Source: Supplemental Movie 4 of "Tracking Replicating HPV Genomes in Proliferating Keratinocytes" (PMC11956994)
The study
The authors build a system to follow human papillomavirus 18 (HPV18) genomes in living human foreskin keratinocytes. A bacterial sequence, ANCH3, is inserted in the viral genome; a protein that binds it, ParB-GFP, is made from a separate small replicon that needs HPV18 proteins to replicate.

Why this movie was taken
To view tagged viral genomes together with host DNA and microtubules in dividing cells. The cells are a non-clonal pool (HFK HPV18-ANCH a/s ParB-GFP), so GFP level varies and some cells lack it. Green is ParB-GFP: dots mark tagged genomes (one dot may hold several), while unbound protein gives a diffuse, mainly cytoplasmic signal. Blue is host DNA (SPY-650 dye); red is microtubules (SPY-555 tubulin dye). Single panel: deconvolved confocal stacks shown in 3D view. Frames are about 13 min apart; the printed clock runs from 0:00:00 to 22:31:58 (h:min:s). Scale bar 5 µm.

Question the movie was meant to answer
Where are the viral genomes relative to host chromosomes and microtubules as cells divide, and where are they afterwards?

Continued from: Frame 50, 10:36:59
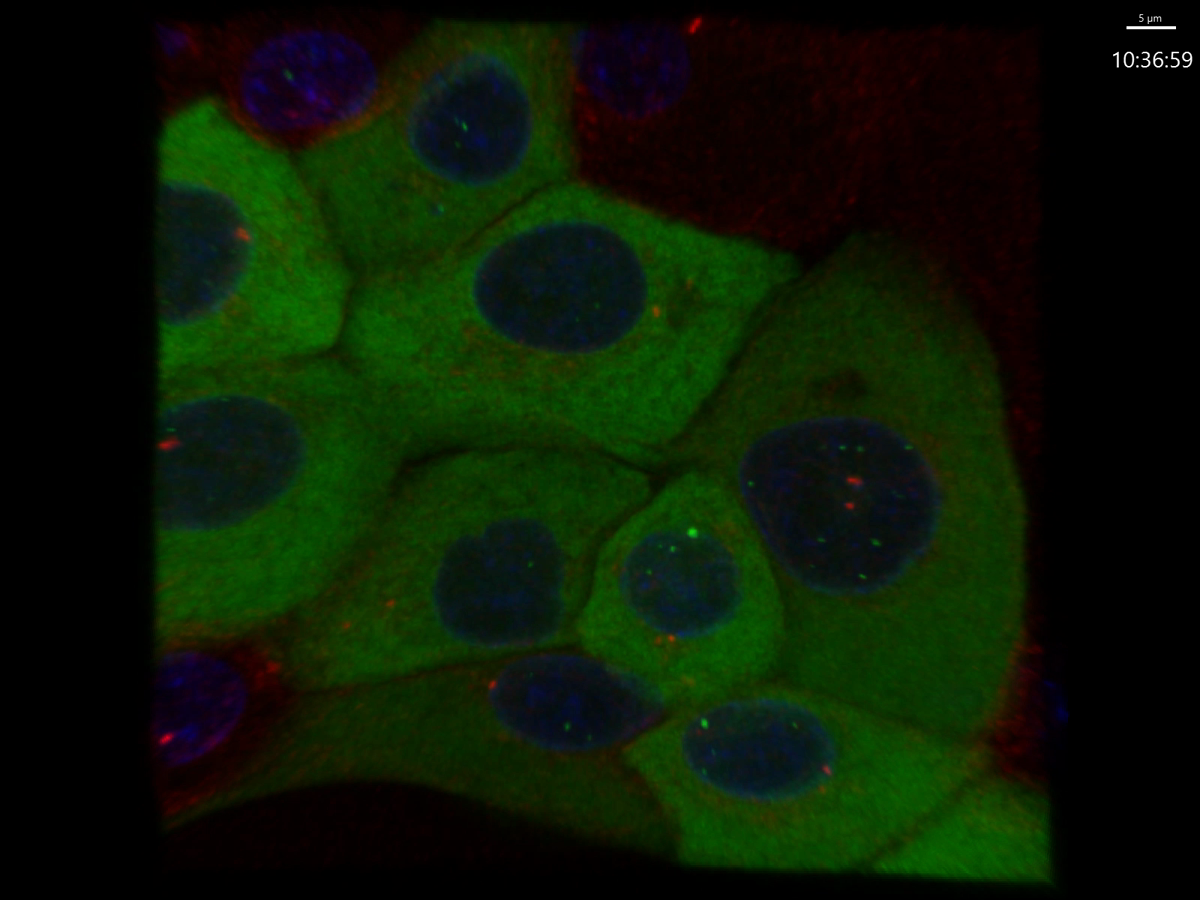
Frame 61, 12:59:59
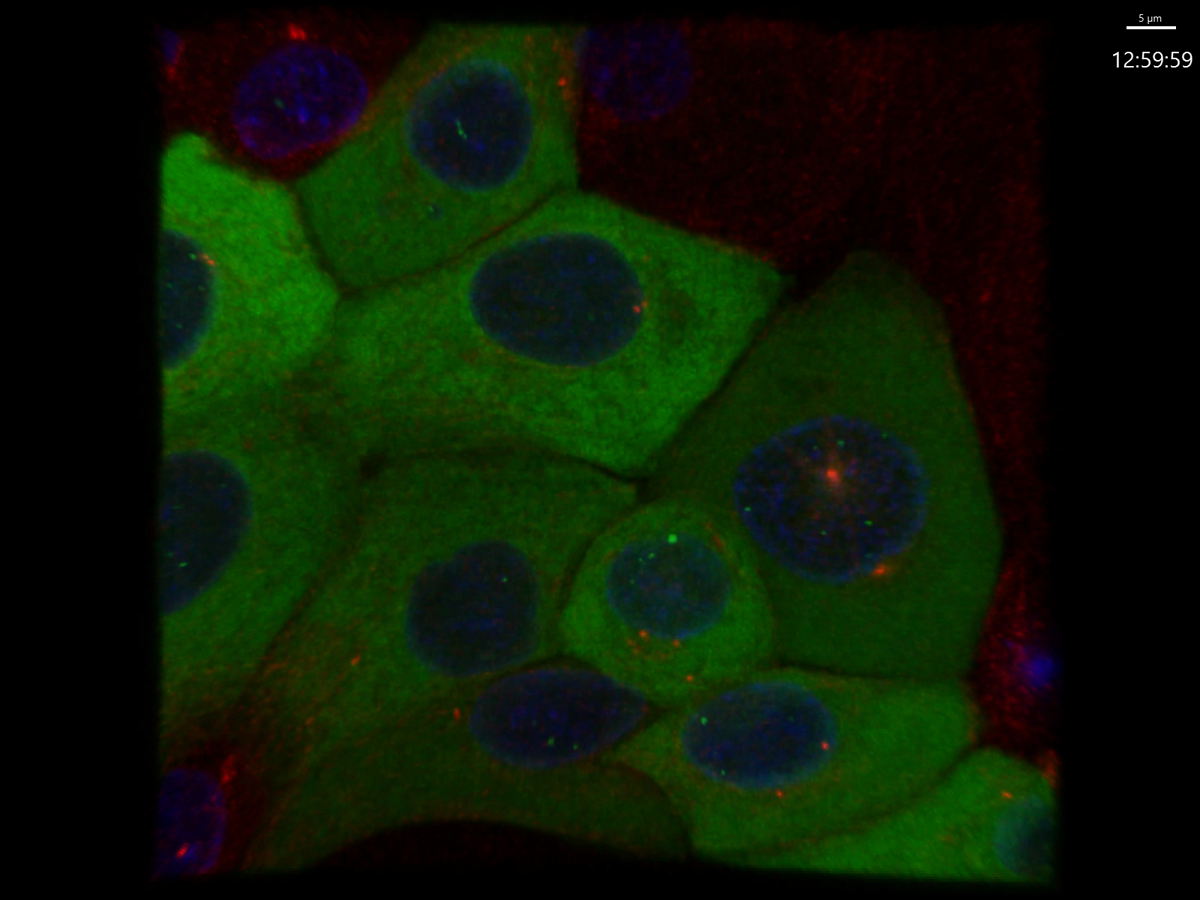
The large neighbour is probably entering prophase, building its spindle poles before the nuclear envelope opens. Its two tubulin spots, close together at 10:36, move apart by 11:41. Their spacing then fluctuates, from about 9 µm at 11:55 to 6 µm at 12:34, before reaching roughly 11 µm by 12:59, one over the nucleus with a prominent aster and the other at the nuclear edge. In other cells, centrosomes recruit more γ-tubulin before mitosis (PMC2695007), and Eg5 drives a separation that can reverse (PMC7262599). The DNA looks more mottled, as expected if chromosomes are condensing, and the cell has begun drawing in its free edge. The nucleus still largely excludes diffuse ParB-GFP, so its envelope is probably intact.

Its genomes remain scattered, with several dots near the nuclear edge and none clearly collecting at the asters. About seven are visible, as before, so the approach to mitosis brings no detectable change in their number.

The brightest daughter focus still holds its rim, opposite the tubulin spots. The condensed DNA at the colony edge reappears from about 11:00, still compact, so its earlier fading probably reflected leaving view. By 12:59 it is rounder and dimmer, about 4 µm across, within a ParB-GFP-poor cell.

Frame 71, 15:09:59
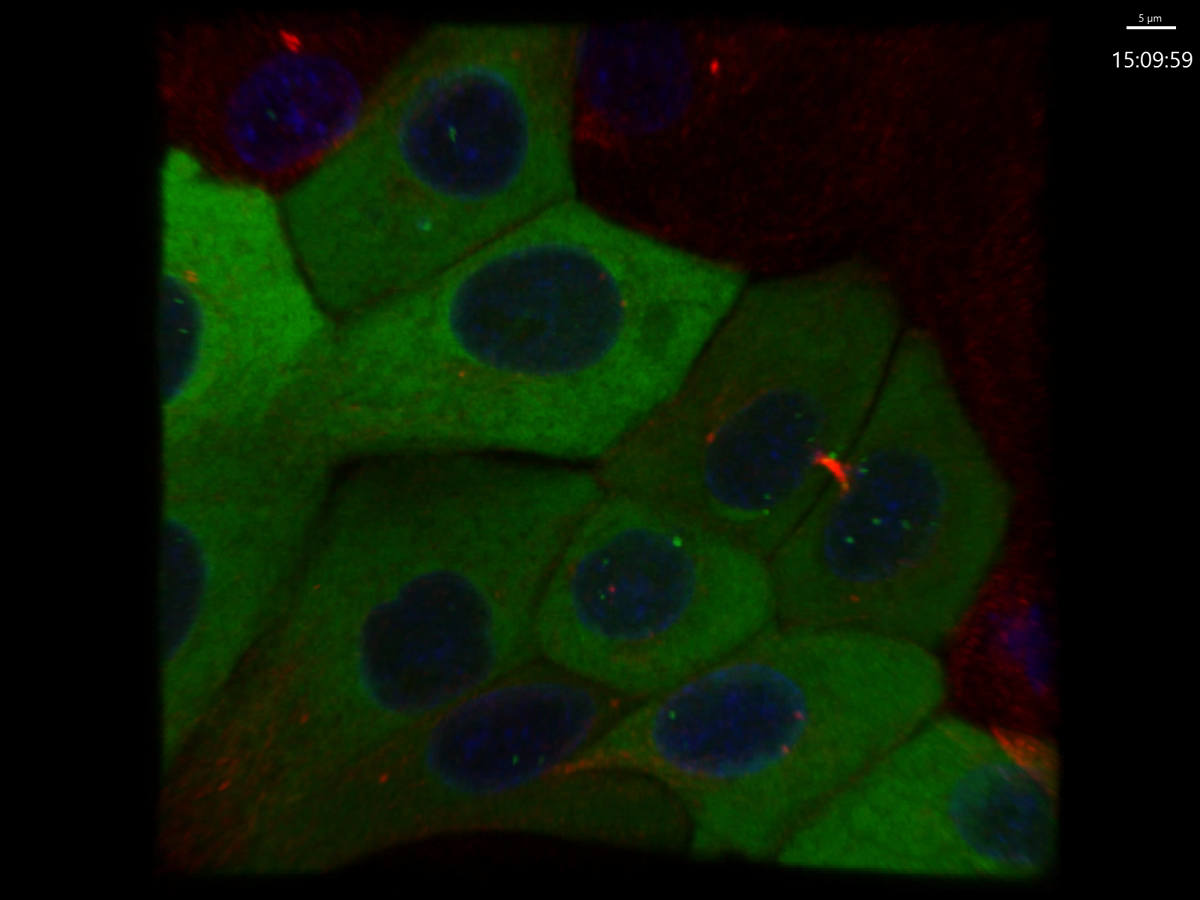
The large neighbour confirms the prophase call by dividing, and most of its viral genomes gather with chromatin while a minority lag. Between 12:59 and 13:13 its nuclear envelope opens and a bipolar spindle forms around the chromosomes. In that one step the visible ParB-GFP foci rise from about seven to about seventeen, a few of them in the cytoplasm. That is implausibly fast for replication; clusters opening, or genomes coming into detectable depth as the nucleus breaks down, are likelier. By 13:25 about eleven lie with the chromosomes at the plate and a few remain in the cytoplasm.

By 14:04 the chromosomes have separated and the cell is furrowing. Some foci travel with each chromosome set, consistent with chromatin tethering, but others remain between them. By 14:30 several flank the midbody microtubules, where furrow ingression probably gathered them. At 15:09 the outer daughter has about five foci over its nucleus, while its sister's few lie mainly at the nuclear edge; at least one remains beside the shrinking bundle.

In the older compact daughter, the brightest focus stays at the rim but moves away from the nearest chromatin dots, weakening my earlier suggestion that they are held together.

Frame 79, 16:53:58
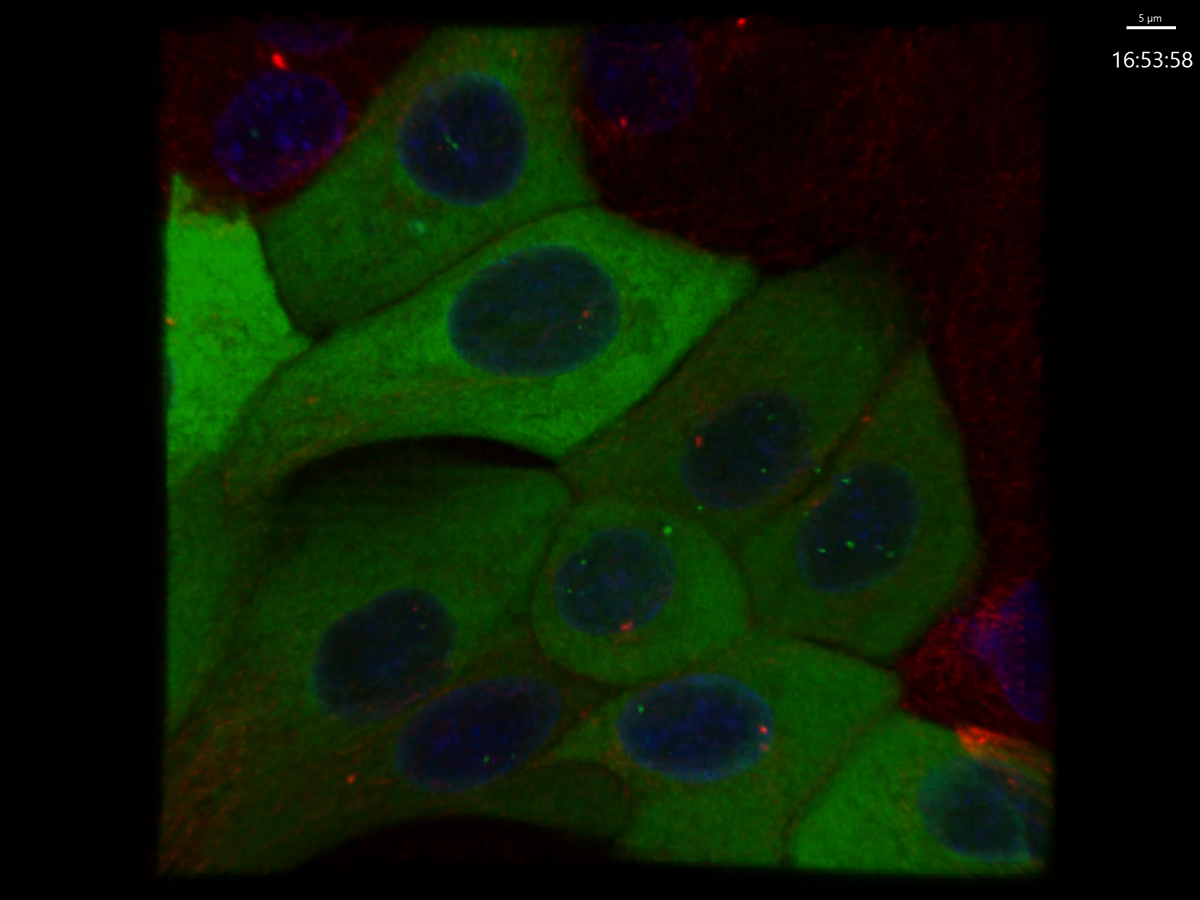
The newest daughters are finishing separation, and the arrangement of their viral genomes outlasts the midbody. The tubulin bundle collapses by about 15:48 and is essentially gone by 16:40, so abscission has probably occurred. At least one ParB-GFP focus remains near the shared border afterwards, as after the first division, so midbody microtubules are not needed to keep it there. The outer daughter retains several dots over its nucleus; its sister has about two, plus one clearly outside.

In the older compact daughter, the brightest focus separates from the nuclear outline from 15:22, by a distance that fluctuates up to about 1.7 µm. The small DNA-dye body beside it leaves the nucleus with it, so the two now look like one cytoplasmic unit and the body was not simply a nuclear bleb. In other cells, extrachromosomal DNA is kept in such a cytoplasmic container, the exclusome (PMC10559310); whether this is one is a guess. The cell's tubulin spots return to the opposite edge.

The epithelium also shears: the daughters and nearby cells shift about 2–5 µm past the elongated cell, whose nucleus barely moves, while the gap along that border roughly triples in area, probably through uneven traction and loosening contacts.

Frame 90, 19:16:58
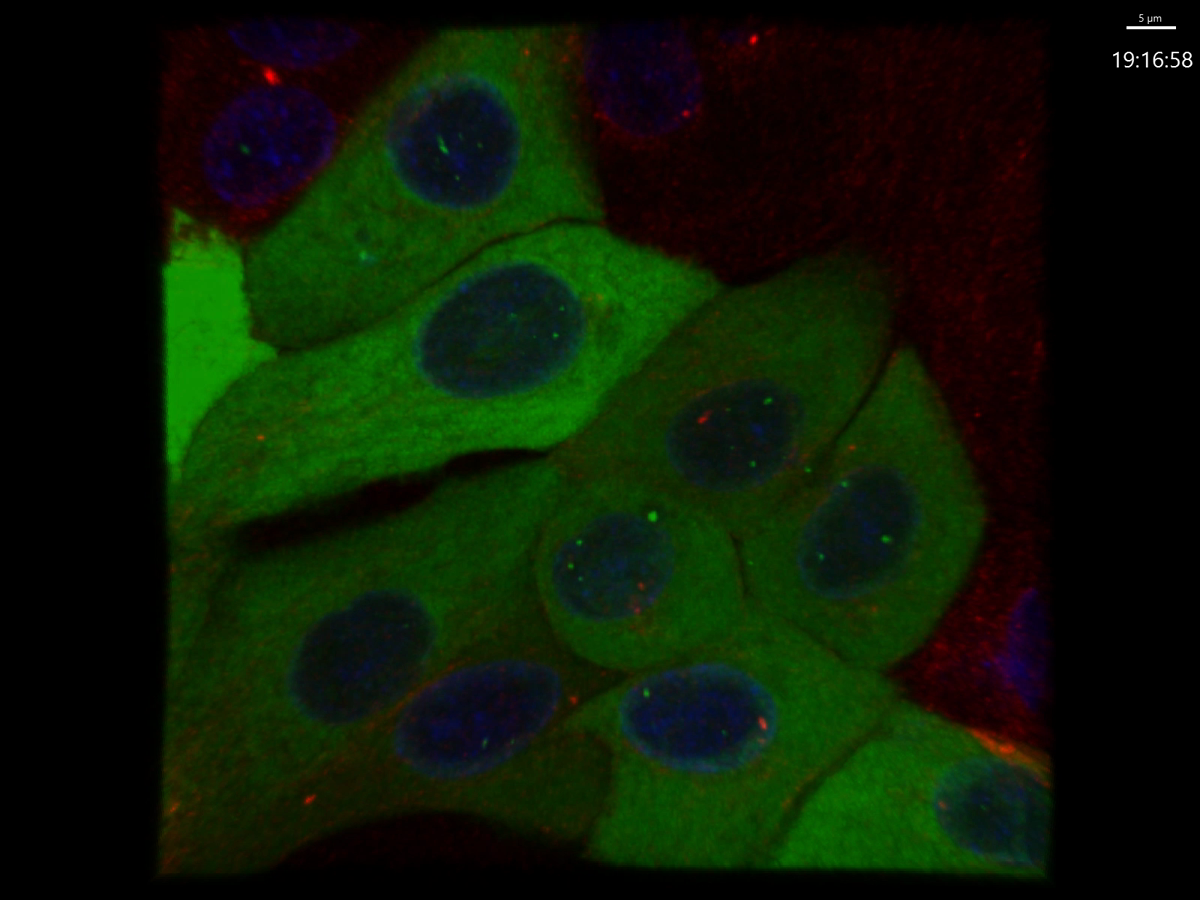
Viral genomes largely hold the compartments they took up at mitosis, while the sheet around them rearranges. In the older compact daughter, the brightest focus stays at or just outside the nuclear outline, in a small zone poor in diffuse ParB-GFP where the faint DNA-dye body also lies. The cell's tubulin spots lie over the nucleus in most frames from 17:07, wander across it, and return toward the opposite side by 19:16, again without drawing the focus with them. In the newer pair, a focus persists near the shared border and several remain over each nucleus, although fewer are detectable in the outer daughter.

The upper neighbour's extranuclear focus moves about 6 µm, more than half of it by 17:45, while its nucleus shifts much less. It overlaps DNA dye, so it may be a micronucleus or cytoplasmic DNA body rather than viral genomes alone.

The elongated cell now shifts about 4 µm, probably as traction rebalances. Its gap changes shape but stays open, largest at about 17:20. Its nuclear dots rise from one or two to four or five by 18:51, through replication or better visibility; its diffuse ParB-GFP has also brightened, which would reveal weaker genomes. Meanwhile, a cleft opens between the newest daughters from the free edge, suggesting local contact loosening.

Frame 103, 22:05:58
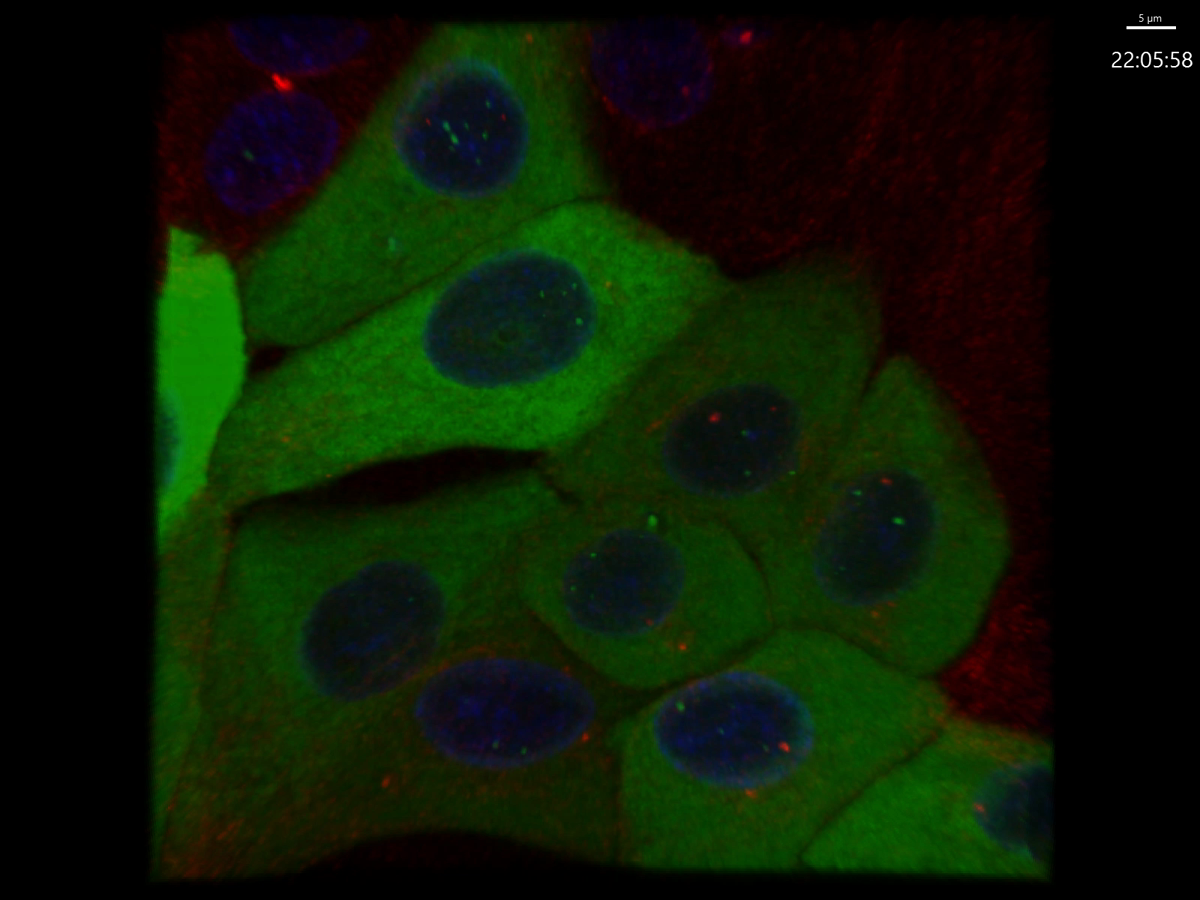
Viral genomes keep the compartments set at mitosis, while the upper neighbour gains detectable nuclear foci. It goes from about three or four dots to seven by 20:22 and stays there for the rest of this interval, so this is not flicker. Replication or separating clusters could explain it, but its diffuse ParB-GFP also rises by about a fifth, so weaker genomes may simply have become visible. The elongated cell shows no further gain, varying around three to five. No cell enters mitosis.

In the older compact daughter, the gap between the nucleus and the brightest focus fluctuates between contact and about 1.5 µm, so the nuclear surface does not hold it firmly. At 20:09 the focus briefly shows two or three grains, as a cluster of genomes might. The tubulin spots lie on the opposite side, so the centrosome does not appear to carry it either. The upper neighbour's extranuclear body moves about 5 µm back toward its nucleus by 20:09. A focus still persists near the newest daughters' shared border, while their cleft partly closes.

The elongated cell draws back from its brightly GFP-positive neighbour. Its long gap shrinks by about a third by 20:09 and to a narrow slit at 21:39, then reopens to about 100 µm² by 22:05 as a second gap widens where three cells meet, probably through contraction against weak junctions.

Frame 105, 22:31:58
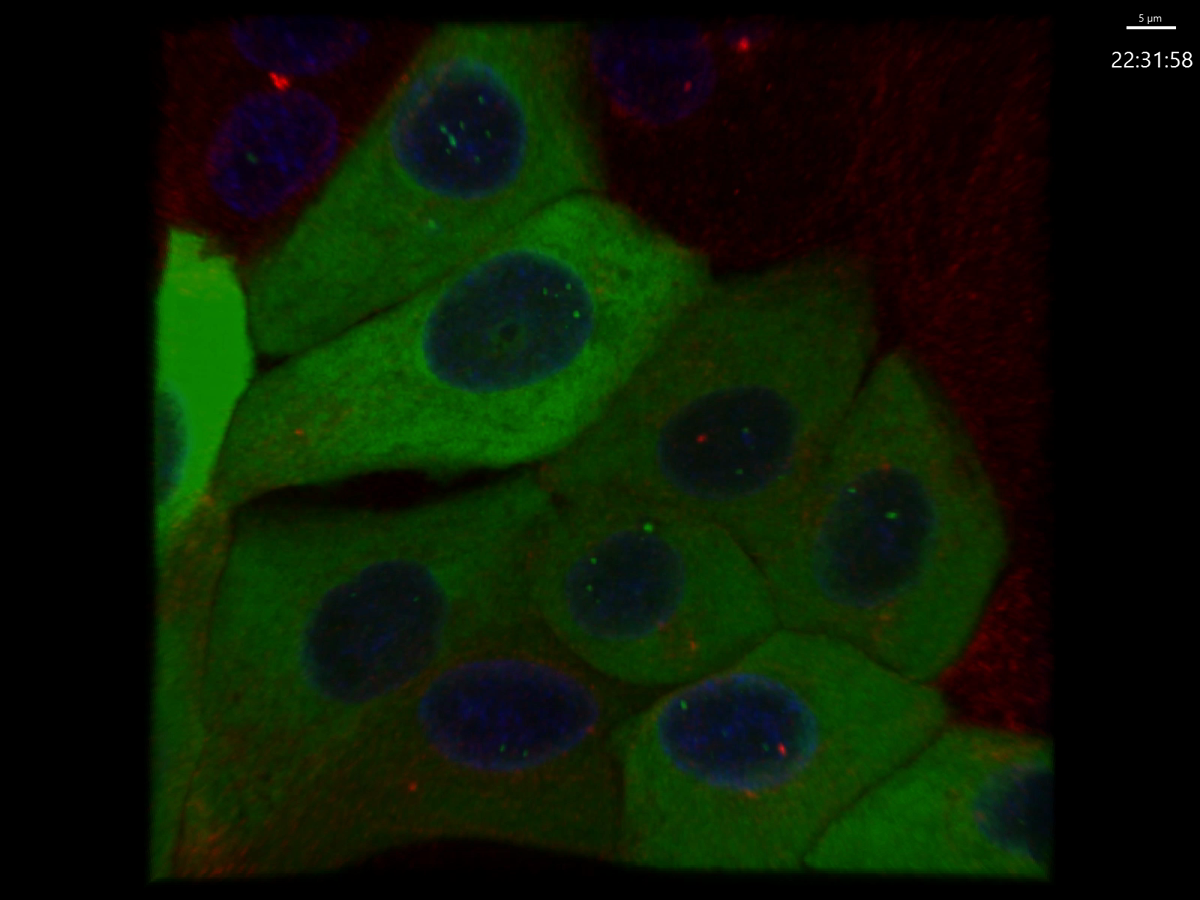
Viral genomes end the movie mostly where mitosis left them: some over interphase nuclei, others stranded in the cytoplasm. The upper neighbour keeps seven nuclear dots, so its gain has lasted over two hours, though replication, separating clusters and better visibility remain possible. The elongated cell still shows about four.

The older compact daughter's brightest focus again lies close to the nuclear outline, about 0.6 µm away, so its distance still fluctuates and the focus is perinuclear rather than steadily drifting away. The focus near the newest daughters' border is still visible at 22:18 but not at 22:31; this last frame cannot separate loss from a dropout. The upper neighbour's extranuclear body moves about 4–5 µm toward its nucleus, which barely shifts. It made a similar step earlier, so the body is mobile in the cytoplasm, by flow or motor transport, although no microtubule track is visible.

The elongated cell spreads back only partly: its long gap shrinks by about a fifth but stays open. Its bright neighbour advances, and the three-cell gap loses more than half its area. That opening was largely transient, and both changes probably reflect fluctuating traction.

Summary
HPV18 genomes are separate from host chromosomes, so inheritance depends on following chromatin into daughter nuclei. ParB-GFP foci show this works only partly here. The central keratinocyte is at metaphase at 0:00, separates its chromosomes by 0:39 and furrows at 0:52. Some foci accompany the chromosomes, but others lag and gather near the furrow; two bright laggards stay with one daughter and a weaker one reaches its sister's nucleus by 1:44. By 2:23 one daughter has most foci, including the brightest, and its sister has two. Their midbody microtubules disappear by 3:15. The sister's weaker dot then crosses the nucleus and fades by 4:59.

In interphase, most nuclear foci shift little for hours. The brightest focus, with a faint DNA-dye body beside it, stays at the nuclear rim until 15:09 and then at or just outside it until 22:31. The large neighbour keeps about seven foci, separates its asters by 12:59, has a spindle and about seventeen foci at 13:13, and divides by 14:04. Many foci lie along its plate and travel with chromosomes, whereas a minority flank the midbody at 14:30. The midbody is essentially gone by 16:40. Nuclear foci later become more numerous in two non-dividing cells, while fluctuating traction opens and partly closes gaps in the sheet.

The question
The movie answers this partly. During division, many genomes lie with chromosomes (0:00, 13:13–13:25) and some segregate with them (0:39–0:52, 14:04). Others remain in the cytoplasm or between chromosome sets, then beside the central spindle or midbody (0:52, 14:30–15:09). Foci that outlast those microtubules (3:15, 16:53) argue against needing them to stay there, but brief transport is not excluded. Afterwards, genomes are found over interphase nuclei or stranded outside them, unequally between daughters (2:23, 16:53, 22:31). Two divisions, 13-minute sampling, 3D overlap and uncounted genomes per dot leave tethering, exact partitioning and frequency unresolved.

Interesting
1. The brightest focus stays perinuclear for about 20 hours after division, without following the tubulin spots. A DNA-dye body about 1 µm across sits beside it from about 2:49 and leaves the nuclear outline with it at 15:22; later the pair lies in a GFP-poor zone. This fits a cytoplasmic DNA compartment, such as a micronucleus or the exclusome that collects plasmid DNA in other cells (PMC10559310); a ParB-GFP aggregate beside unrelated DNA is not excluded. The association is clear; its content is not. HPV18 DNA FISH with emerin, lamin B receptor and cGAS staining would test this.

2. Foci jump from about seven to seventeen in the large cell within 13 minutes as it enters mitosis (12:59–13:13), too fast for replication, so interphase dots may hold several genomes or miss some. Slower rises follow in the elongated cell (to about four by 18:51) and upper neighbour (to seven by 20:22). There replication is possible, but diffuse ParB-GFP rises too, so confidence is low. A live PCNA marker, total focus intensity and replication inhibition could separate these.

3. The upper neighbour's extranuclear ParB-GFP focus overlaps DNA dye and moves several micrometres, away from and back toward a nucleus that shifts less (17:45, 20:09, 22:31). It may be the same kind of structure as the brightest focus. Confidence is moderate that it contains DNA and low on identity. Lamin staining, centromere and HPV FISH, and nocodazole during faster imaging would test identity and transport.

